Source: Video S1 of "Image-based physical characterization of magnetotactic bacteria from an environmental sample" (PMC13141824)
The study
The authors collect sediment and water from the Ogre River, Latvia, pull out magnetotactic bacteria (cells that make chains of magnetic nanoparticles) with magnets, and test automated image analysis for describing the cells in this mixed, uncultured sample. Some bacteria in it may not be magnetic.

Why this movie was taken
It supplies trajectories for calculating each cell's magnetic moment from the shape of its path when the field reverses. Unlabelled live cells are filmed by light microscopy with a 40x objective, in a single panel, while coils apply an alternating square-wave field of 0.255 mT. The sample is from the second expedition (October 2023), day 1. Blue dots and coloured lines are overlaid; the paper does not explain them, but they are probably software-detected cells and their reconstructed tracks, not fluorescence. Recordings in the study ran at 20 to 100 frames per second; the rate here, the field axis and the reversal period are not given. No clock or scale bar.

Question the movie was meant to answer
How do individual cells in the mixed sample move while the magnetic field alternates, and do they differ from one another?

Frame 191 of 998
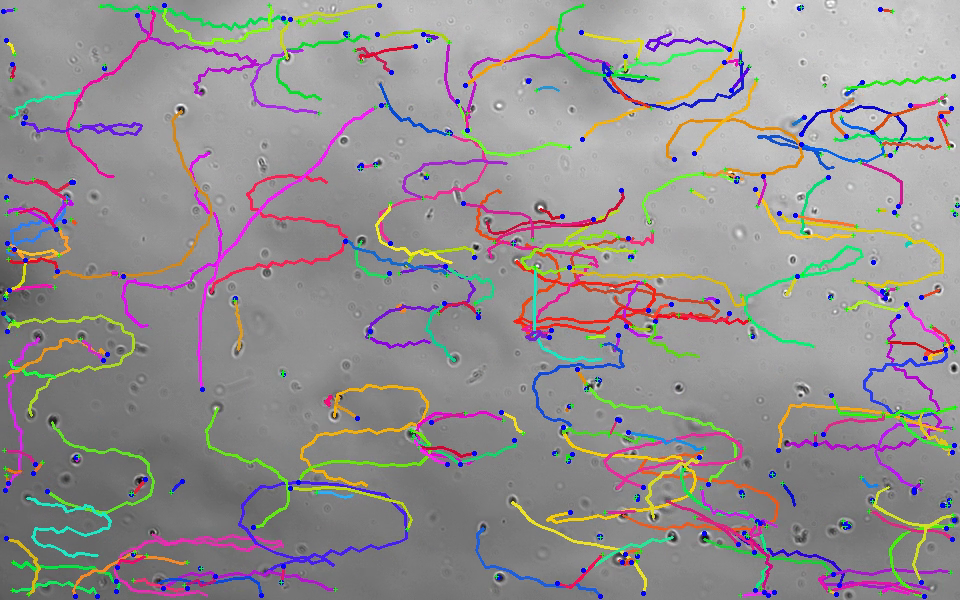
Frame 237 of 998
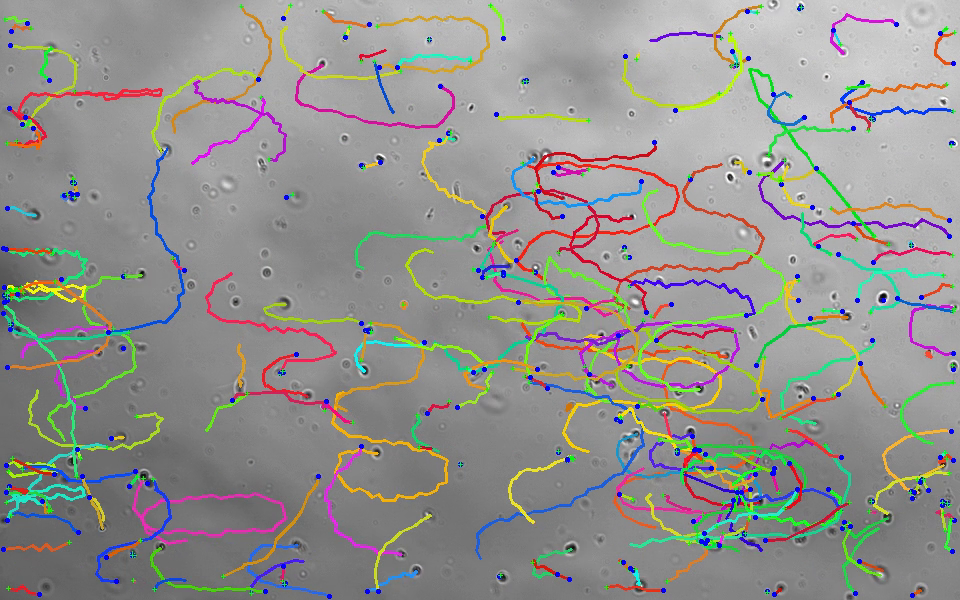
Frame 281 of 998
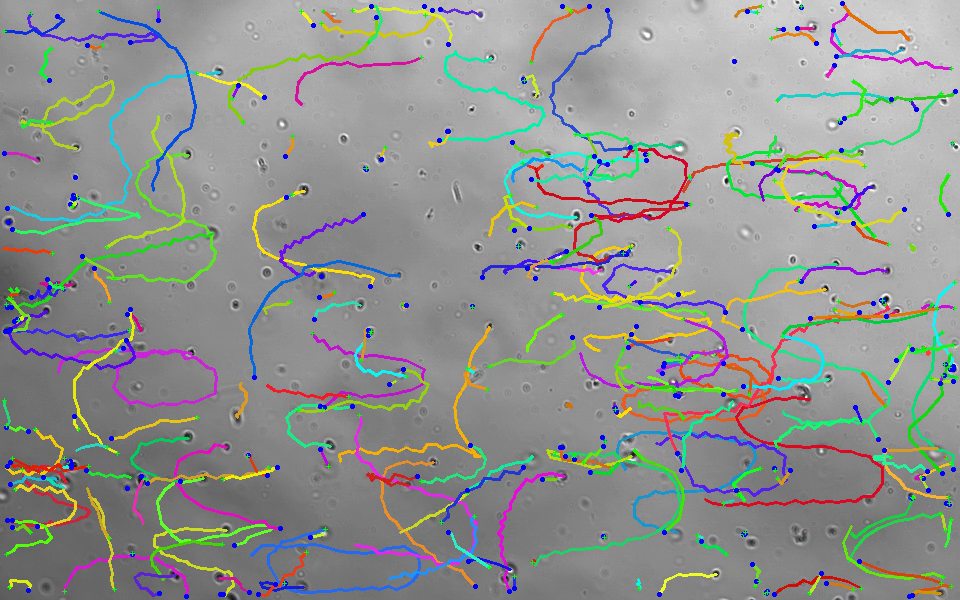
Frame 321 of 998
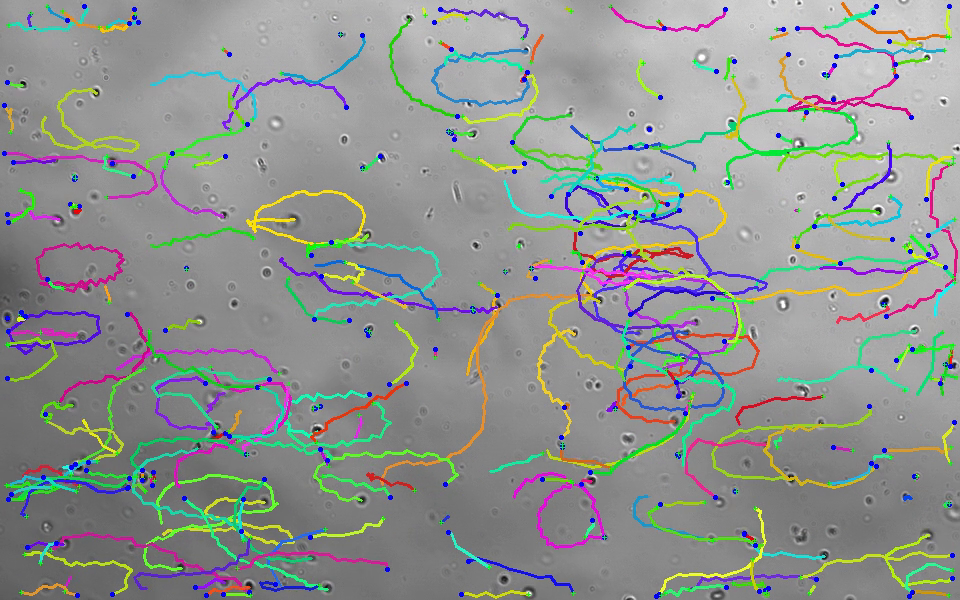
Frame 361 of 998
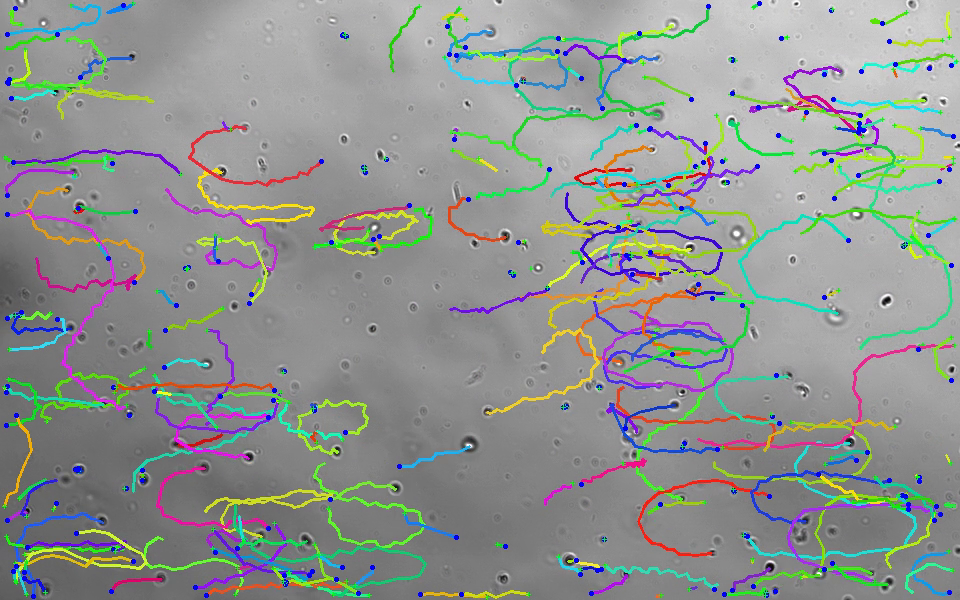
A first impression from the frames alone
A recurring class of fast, smooth swimmers that the field only partly turns. A few bodies cross the shared axis on smooth arcs, at about 1.5 to 1.8 times the distance per frame of the loopers. They bend only partly at a beat, and they lack the coarse zigzag. At a given moment and drag, higher speed enlarges a turn but should not leave it unfinished, so these cells probably also have a smaller moment or more rotational drag. High speed, a smooth path and weak alignment occurring together suggests a distinct cell type carried through magnetic enrichment, rather than the tail of one population. This grouping is inference from a few cells.

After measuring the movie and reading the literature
A few very fast cells turn unusually slowly
In this movie of river bacteria, seven of the eight fastest well-measured tracks are turned by the reversing magnetic field more slowly than the typical cell, but their apparent smoothness is mostly what an ordinary wobble looks like when stretched over a longer path, and a separate cell type is not shown.

Two results limit this finding. The four very fast tracks that the first reader did not name do not by themselves show slow turning (p=0.32), and no other alternating-field movie exists here to repeat it.

Most cells in this river sample swim to and fro as the field reverses every 20 or so file frames, and turning takes much of each half-period. The first reader noticed a few bodies crossing this pattern on fast, smooth, unfinished turns.

The bodies are real. In four of four named places, and in two further fast tracks, a cell image travels with the line tip. They cover 22 to 26 pixels per two frames against a median near 14.

They also turn slowly. In the standard dipole picture the turn rate depends on moment, field and drag, not on swimming speed. Seven of eight tracks at or above 22 pixels have fitted rates below 4.1 per half-period, median 2.57 against about 6 overall (p=0.0037; distribution). The eighth is 11.8. Six of the seven have rates about two or more standard errors above zero, so they respond to the field; one need not. The effect holds for path-speed cuts from 21 to 24 pixels but fades at 20 (p=0.053) and 18 (p=0.35), and across all cells faster ones turn slightly faster (rho +0.25). The pattern is confined to the extreme tail and to seven cells.

The smoothness does not add evidence. Fast cells look smoother over a fixed length of path, but stretching ordinary paths to the same speed with their wobble unchanged makes them nearly as smooth, and all twelve fast tracks examined fall in that range. Over a fixed time there is no difference (p=0.67).

Slow turning is also not special to fast cells: 224 of 824 tracks turn as slowly, only 15 of them at 20 pixels or more. A mixture model finds no small fast cluster, and body size is confounded by focus. Cause remains untested: lower moment, larger drag, or depth motion.

The paper's Fig 9 has a fast tail within one cloud. Its moment figures hold nearly all cells below about 80 um/s and show no fast, low-moment group; cells with unfinished turns were probably excluded, which is inference. It reports no link between moment and speed. Wide speed ranges and turn times set by moment and drag are known, as are fast helical cocci.

Conclusion: a real but tiny set of fast, slowly turning cells; chance in a continuous population remains a serious rival, and a distinct cell type is unproven.

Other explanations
1) Tail of one population, with a few cells combining high speed and slow turning by chance: about 40%. For: n=7, cut chosen after seeing data, unnamed cells p=0.32, opposite trend in the bulk (rho +0.25), 224 of 824 tracks turn as slowly with only 15 of them at >=20 px. Against: p=0.0037 at 22 px and p<=0.007 for every path-speed cut from 21 to 24 px.
2) Smoothness is a by-product of speed: about 90%. Stretching loopers' paths 1.95 times while keeping their wiggle lowers it from 0.87 to a median 0.62 px (5-95%: 0.36-0.93); all 12 fast tracks examined (0.38-0.84) lie inside; fixed-time test p=0.67.
3) Selection: displacement speed favours straight paths and strengthens the effect; path speed reduces this bias. Loss of tightly turning fast cells by either linker is not excluded.
4) Non-magnetic swimmers: possible for one of seven (omega*T 0.36+-0.68), not for all.
5) Depth motion: several fast cells change focus, so projected turn angles may be wrong; it cannot inflate projected speed. Untested.
6) Identity jumps: rejected for the 6 viewed.

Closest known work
Nearest is PMC13141824 itself (opened): same movie, broad speed range, three moment/radius populations, no m-v correlation. Left as new: only the count of 7 of 8 very fast tracks turning slowly, which it does not report. PMC3861366 (opened, passages): U-turn method in AMB-1, turn time set by moment and drag, projection distorts widths, speed 44+-18 um/s; no fast/slow-turning group. PMC7010408 (opened, passages): magnetic cocci at 100-500 um/s on helical paths, so fast cells need not be smooth; no turn-rate comparison. PMC3906569 (not opened, abstract only): models rod-shaped cells in time-dependent fields. Four searches found no report of such a subgroup; openly licensed papers only.

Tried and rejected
First linker lost fast tracks; replaced in a check. Third-difference zigzag index was dominated by tip noise. The 50-px wiggle difference (p=6e-6) was explained by the stretched-path control. Body size from dark area at the tip ranged from 29 to 127 px in five fast cells (population 10-90%: 31-97), confounded by focus and overlay; no common body type. Mixture models chose two broad components and no small fast one. Unnamed-cell test p=0.32 and lower speed cuts went against the claim. Overall rho between speed and turn rate is positive. Absolute speed and moment not computed: frame rate and scale are not given.

